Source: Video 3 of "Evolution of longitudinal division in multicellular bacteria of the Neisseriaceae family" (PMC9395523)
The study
The authors compare the genomes, cell structure and growth of Neisseriaceae, a family with coccoid, rod-shaped and multicellular species, many from the mouths of warm-blooded animals, to ask how their shape and way of dividing evolved.

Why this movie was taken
It is part of a set of live recordings of growth, one per species. This one shows Simonsiella muelleri, an oral bacterium that forms stable filaments of more than two cells; its cells can be up to 4 µm long. No mutation or drug treatment is mentioned. Exponential-phase bacteria were loaded into a CellASIC ONIX microfluidic plate and grown in flowing meat extract medium at 37 °C with 5% CO2. Single panel, phase contrast (60x Ph3 objective), no fluorescent marker. The printed clock runs from 00:00 to 06:00, probably hours:minutes, so about 5 min per frame over 73 frames. The length of the scale bar is not stated. The paper does not identify the dark round objects in the field.

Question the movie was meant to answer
How do S. muelleri filaments grow and divide over time?

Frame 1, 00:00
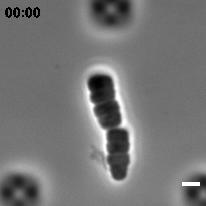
Simonsiella muelleri lives as a chain of cells whose sisters stay attached after division, and this short filament is already a growing product of that process. Four blocks are separated by clear clefts, and most carry a fainter groove or band near their middle. This suggests pairs of sister cells, roughly eight compartments in all, with older boundaries between blocks and younger septa within them. Phase contrast reports dry mass and thickness, so membranes and septal wall are inferred from these lines.

Most compartments are wider across the filament than long along it. In other work, Simonsiella cells have their long axis across the filament and septate parallel to it, so each division adds a cell to the row. In bacteria generally, FtsZ organises the septal peptidoglycan machinery, while amidases split the shared wall; filaments persist when that splitting is incomplete.

The filament is not uniform: one end cell is tapered and rounded, and the central junction is deeply notched and offset, perhaps a weak point where it could later break. The dark round objects are probably chamber support posts.

With fresh medium flowing, the movie will test whether cells elongate and septate all along the filament or only at its ends, and whether it ever fragments.

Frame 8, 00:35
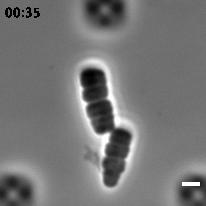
The filament is growing along its length while coming apart at its central junction. Both halves have lengthened by roughly 15–20% with little change in width, which suggests that new wall goes mainly into elongation along the chain. Several compartments contribute, so growth is not confined to the tips.

Septation advances alongside it: in the end block opposite the tapered cell, the faint mid-block groove has sharpened into a clear cleft, and grooves in the neighbouring block and the other half have become more distinct. Sister cells there are probably completing their septa and beginning to round their new faces, yet they stay broadly attached.

The central junction behaves differently. From about 00:20 the two halves pivot and a gap opens on one side, leaving contact only at a corner. This supports the suspected weak point. Probably wall-splitting enzymes have cut this older septum unevenly, while elongation against chamber drag forces the halves to buckle. Whether wall still bridges that corner cannot be resolved.

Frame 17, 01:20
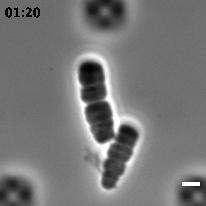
The two halves keep elongating, and they now slide past each other instead of meeting end to end. The half farther from the tapered cell lengthens by about 25% in 45 minutes at nearly constant width, the other by roughly 10–15%. Within the faster half, every part grows, but unevenly: the outer end compartment gains nearly 30%, the inner pair about a quarter and the compartment between them only about 15%, perhaps because neighbours are at different cell-cycle stages. In the tapered half, the tapered end block hardly lengthens, so the gain comes from the two blocks nearer the break.

Clefts deepen in the tapered half, and pale transverse lines appear inside its second block, probably new septa or wall ingrowth. The longer half's end compartment grows without a clear new cleft, so elongation may precede visible septation there.

At the failed junction, contact shifts from the corner of the tapered half's inner end cell onto its flank, and that cell's former junction face now lies exposed. This favours nearly complete separation, with growth pushing the halves alongside each other, although a small wall hinge could remain. The other junctions hold, so splitting is still selective.

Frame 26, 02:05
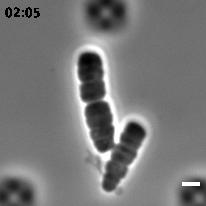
The longer half keeps elongating along the filament axis, by about 23% in 45 minutes with no clear gain in width, which projects to a length doubling of roughly two and a half hours. The compartment that had lagged in the longer half now lengthens by about 20%, as fast as its outer neighbour. This favours staggered cell cycles over a persistently slow cell. The tapered half adds only about 12%, all of it in the two blocks nearer the break, while its tapered end block keeps the same length.

The longer half's outer end compartment shows faint paired notches on its flanks, and the notches in its inner pair are clearer. Probably septal wall synthesis is starting to constrict these cells after a phase of elongation, although no new partition can be seen to close.

Growth keeps sliding the halves past each other at a steady pace. Their contact moves along the tapered half's flank, crossing the cleft behind its inner end cell by about 02:00 and reaching the next block. A contact that travels from one cell to another cannot be a fixed wall hinge, so simple touching or adhesion is more likely. No other junction breaks.

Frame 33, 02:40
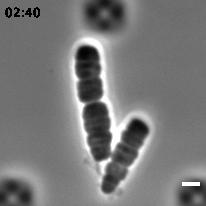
The longer half is now dividing its outer end compartment after a phase of elongation. The paired flank notches seen earlier are now joined by a pale transverse line marking off a rounded cap, most clearly in the last 10–15 minutes. This supports septal ingrowth from both sides and probably reports a nearly complete cross-wall, though phase contrast cannot show whether the cytoplasm is sealed. Its inner pair also gains transverse bands and a deeper cleft between the partners. In the tapered half, the inner end cell develops flank notches, so septation is distributed along the chain.

Growth continues alongside division: the longer half adds about 15% in 35 minutes, the tapered half nearer 10%, with little widening. New septa form while older clefts hold, so cell number can rise without fragmentation. The tapered end block still does not lengthen, and its inner compartment has become paler than its neighbours. That could mean less dry mass in a failing cell, or a tilt of that part of the chain.

Sliding continues at the same pace, carrying the longer half's inner tip along the tapered half's second block towards the next cleft. This fits two separate filaments pushed along each other by growth.

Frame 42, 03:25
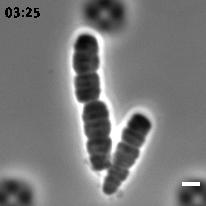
The longer filament is still elongating all along its length while it divides, adding about 18% in 45 minutes at nearly constant width, a doubling time of roughly three hours. The compartment that lagged at first is now the fastest, lengthening by about a fifth and gaining faint transverse bands. It has probably been out of phase with its neighbours and is now approaching septation itself. In the adjacent block, flank notches are now joined by a clearer pale line, consistent with ingrowth of a new cross-wall.

The tapered filament adds only about 7%, yet its inner end cell now has a distinct line across it where only notches showed before. Division can therefore progress while net growth is modest.

Growth pushes both ends of the longer filament outward, and its inner tip slides on to the tapered filament's next cleft. No further junction opens. The longer filament's deep middle cleft becomes slightly more offset, perhaps a future weak point, but its cells stay attached.

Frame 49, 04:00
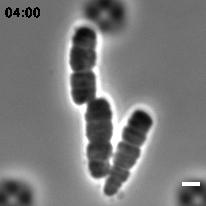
The longer filament is now failing at its deep middle cleft, much as the original chain did at its centre. Its two halves have shifted sideways from a slight offset to most of a cell width, the clearest change coming after about 03:40. Their rounded ends now overlap and meet only at a corner, which bears out the suspected weak point. This is probably among the filament's oldest surviving septa, where wall-splitting enzymes have had longest to act. The joint buckles as the filament's outer end reaches the edge of the nearby post, so growth against that obstacle, the neighbouring filament or drag could have levered the weakened joint apart. Remaining wall at the corner cannot be excluded.

Both halves still elongate by about 13% in 35 minutes at steady width, so the loosening joint slows growth little, if at all. Flank notches and the cross-line behind the outer cap become clearer, while younger junctions hold. The pieces are nearly equal, suggesting that selective opening of old septa divides the filament into multicellular daughters. The tapered filament adds only about 5%.

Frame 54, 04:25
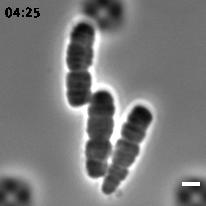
The two new daughter filaments now accommodate their growth by sliding past each other at the broken junction. Each lengthens by about 9–10% in 25 minutes at steady width, close to the earlier rate. The place where growth shows has changed: until 04:00 the outer ends were pushed outward while the inner ends stayed put, but now the inner ends advance fastest, more than doubling the overlap. The middle filament's outer end barely moves, and the other's advances past the post more slowly than before. Drag, the post and contact with neighbours probably resist outward movement, so the opened junction yields first.

Contact has shifted from corner to corner towards flank against flank, repeating what followed the first break. This favours near-complete separation of the old septum, but a grey patch still joins the two inner end cells. It could be a residual wall strand, surface adhesion or simply their overlapping edges.

Transverse bands strengthen in the inner blocks of the post-side filament from about 04:15, consistent with further septation, although a slight focus shift could sharpen them. All younger junctions hold. The tapered filament adds only 3–4%, so its slower growth persists.

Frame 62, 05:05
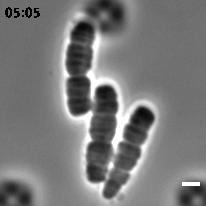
The two daughter filaments keep sliding past each other as they grow, and the break now looks essentially complete. Each adds about 13% in 40 minutes at steady width, slightly slower than before, while their overlap roughly doubles. The middle filament extends almost only at its inner end, whereas the post-side filament advances at both ends, its outer end slipping along the post. The grey contact patch stays near the post-side filament's inner corner but travels down its sister's flank, behind that cell's tip. A wall strand anchored to both cells should not move this way, so adhesion or overlapping edges now seems likelier than residual septum.

Septation continues behind the intact junctions: transverse lines and flank notches sharpen within the post-side filament's blocks and near the middle filament's inner end. Each daughter also deepens a cleft near its own middle. These are probably its oldest remaining septa, where wall splitting is furthest advanced, and so candidates for the next break, but both still hold. The tapered filament adds only about 5%. Its tapered end block still does not lengthen, and that block's inner compartment pales further, consistent with failing cells there, though a change of tilt remains possible.

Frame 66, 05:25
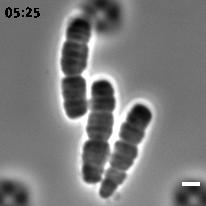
The two sister filaments keep growing past each other without fragmenting again. Each lengthens by about 5–7% in 20 minutes at steady width, close to the last interval's rate, and their overlap grows by roughly a quarter. The middle filament still extends almost wholly at its inner end. The post-side filament extends about equally at both ends, so the post deflects its outer end but does not block it. The grey contact patch now lies farther from the post-side filament's inner tip, having moved off its corner and onto its flank, and that end cell looks rounder. Contact has therefore shifted along both partners over time, which further favours adhesion or simple closeness over a surviving septal strand.

Septation continues inside the attached blocks: transverse bands become clearer in the middle filament's second block from its inner end, and faintly in its inner end cell, probably early septal ingrowth, although slight focus changes could contribute. The deep clefts near both filaments' middles hold without sideways displacement, so wall splitting there is presumably incomplete. The tapered filament gains only about 2%, so its lag persists.

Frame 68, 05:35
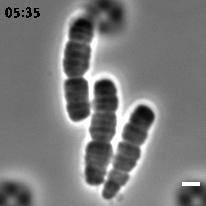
The two sister filaments are still elongating and sliding past each other, and no further junction breaks. Each gains about 3% in 10 minutes at steady width, matching the recent rate. Most of this again appears at the inner ends, where the overlap grows by roughly a tenth.

Inside the attached blocks, septation seems to be continuing. The middle filament's second block from its inner end now carries several parallel transverse bands, and its inner end cell shows them more clearly. Closely spaced bands within one block suggest that new septa start before older partitions have matured into clefts, so division runs ahead of separation. Banding sharpens in several other blocks too, so a focus change may contribute, and not every band need be a septum.

The post-side filament's deep cleft stays aligned, so its remaining wall probably still carries load. The tapered filament gains only about 1%, within measurement error.

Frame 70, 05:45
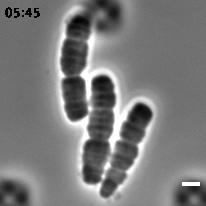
The two sister filaments continue to elongate by sliding past each other, each gaining about 2–4% in 10 minutes at steady width, and no junction opens. The middle filament advances at its inner end, while the post-side filament gains at least as much at its outer end, past the post; the overlap grows by nearly a tenth. The post-side filament's inner corner has now passed the cleft behind its sister's inner block and touches the next block's shoulder, while the older grey contact patch, farther back along both flanks, is fading as a gap opens there. Contact is therefore being lost at one place and remade at another, more like adhesion or close packing than a tether.

The middle filament's second block keeps its parallel transverse bands in the same places. They soften around 05:40 and sharpen again, so focus alters their contrast, but their fixed positions favour real partitions or ingrowing septa. No band has matured into a deep cleft, consistent with septation running ahead of wall splitting. The tapered filament gains about 1%, too little to distinguish from error.

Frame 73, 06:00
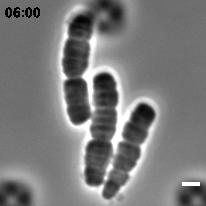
The two sister filaments end the movie still elongating as intact multicellular units. Each gains about 4% in 15 minutes at steady width, mostly at its inner end, so the overlap grows by roughly 15%. The post-side filament's inner corner slides farther down its sister's second block and is now their main contact, while the earlier grey patch has thinned almost to nothing. The cells that once shared this septum no longer visibly join, so their separation is complete as far as phase contrast can show. At this rate length would double in a little over four hours, against about three earlier. The slowing is modest and unexplained; drag, contact or light exposure could contribute, while flowing medium makes simple starvation less likely.

The middle filament's parallel bands persist, and its inner end block looks more scalloped along one flank, consistent with shallow constriction at young septa. The deep clefts near both filaments' middles stay aligned, so wall splitting there has not led to a break. The tapered filament barely grows.

Over six hours, one chain became three by two breaks, each at a deep central and probably old septum. Elongation and septation were distributed along the chains, except in the tapered end block, while most junctions held, so filaments propagate by occasional fragmentation rather than by releasing single cells.

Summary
Simonsiella muelleri grows as a chain that lengthens along its axis, septates across it and mostly stays attached, so cell division and filament separation are distinct events. In other work the genus divides longitudinally [PMC10102025], so this lengthening probably reports cells widening and splitting along their long axis. Within blocks, flank notches and then pale transverse lines appeared (clearly from about 02:40), probably reporting septal ingrowth. The older clefts between blocks deepened, but only two junctions failed. The original chain began opening at its central cleft around 00:20. The faster half then broke at its own middle cleft, visibly from about 03:40, and its daughters slid past each other until 06:00. Incomplete splitting of septal wall probably holds sisters together, while growth against drag and obstacles levers open the weakest septa.

That faster half and its descendants grew roughly fourfold in total length, while the tapered half only about doubled, because its tapered end block stopped lengthening after about 00:40. Width stayed nearly constant. Growth slowed, with doubling times rising from about two and a half hours to about four. Three filaments remained, each multicellular.

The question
The movie answers this partly. Filaments clearly lengthen at several places along the chain rather than only at their tips, and they multiply by breaking near their middle into multicellular pieces. The frames at 00:00 and 02:05 show elongation and the first separation; 04:00 shows the second; 05:25 and 06:00 show continued growth and new transverse bands without further breaks. No single cell was released.

Septation is supported by bands and notches, but phase contrast cannot show when a septum closes, so cells cannot be counted reliably. Wall insertion, septal machinery and the direction of septal growth are also unseen. One starting chain cannot establish typical rates or break positions.

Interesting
First, both breaks fell near the middle and gave pieces of similar length. Separation may depend on septum age, with old walls trimmed longest, or on mechanical load: the second joint buckled as the filament's outer end reached a post. The position is clear, the cause uncertain with two events. Pulse-chase labelling with fluorescent D-amino acids would date septa; varying flow or confinement, or deleting amidases, would separate the causes.

Second, the tapered filament's slow growth is local. Its end block kept the same length for over five hours and its inner compartment grew paler, while the two blocks nearer the break grew nearly threefold, also slowing late. The end cells could be aged, damaged or developmentally different. The arrest is clear, but from one lineage; the paling could partly be tilt. Tracking many chains with growth and membrane-potential reporters would test it.

Third, blocks acquired several parallel bands before deep clefts formed (middle filament, 05:35–06:00). New septation may begin before earlier sisters separate, which would sustain multicellularity. I am moderately confident, because focus alters the bands. Time-lapse imaging of FtsZ with a membrane dye, or electron tomography, would show which bands are septa.

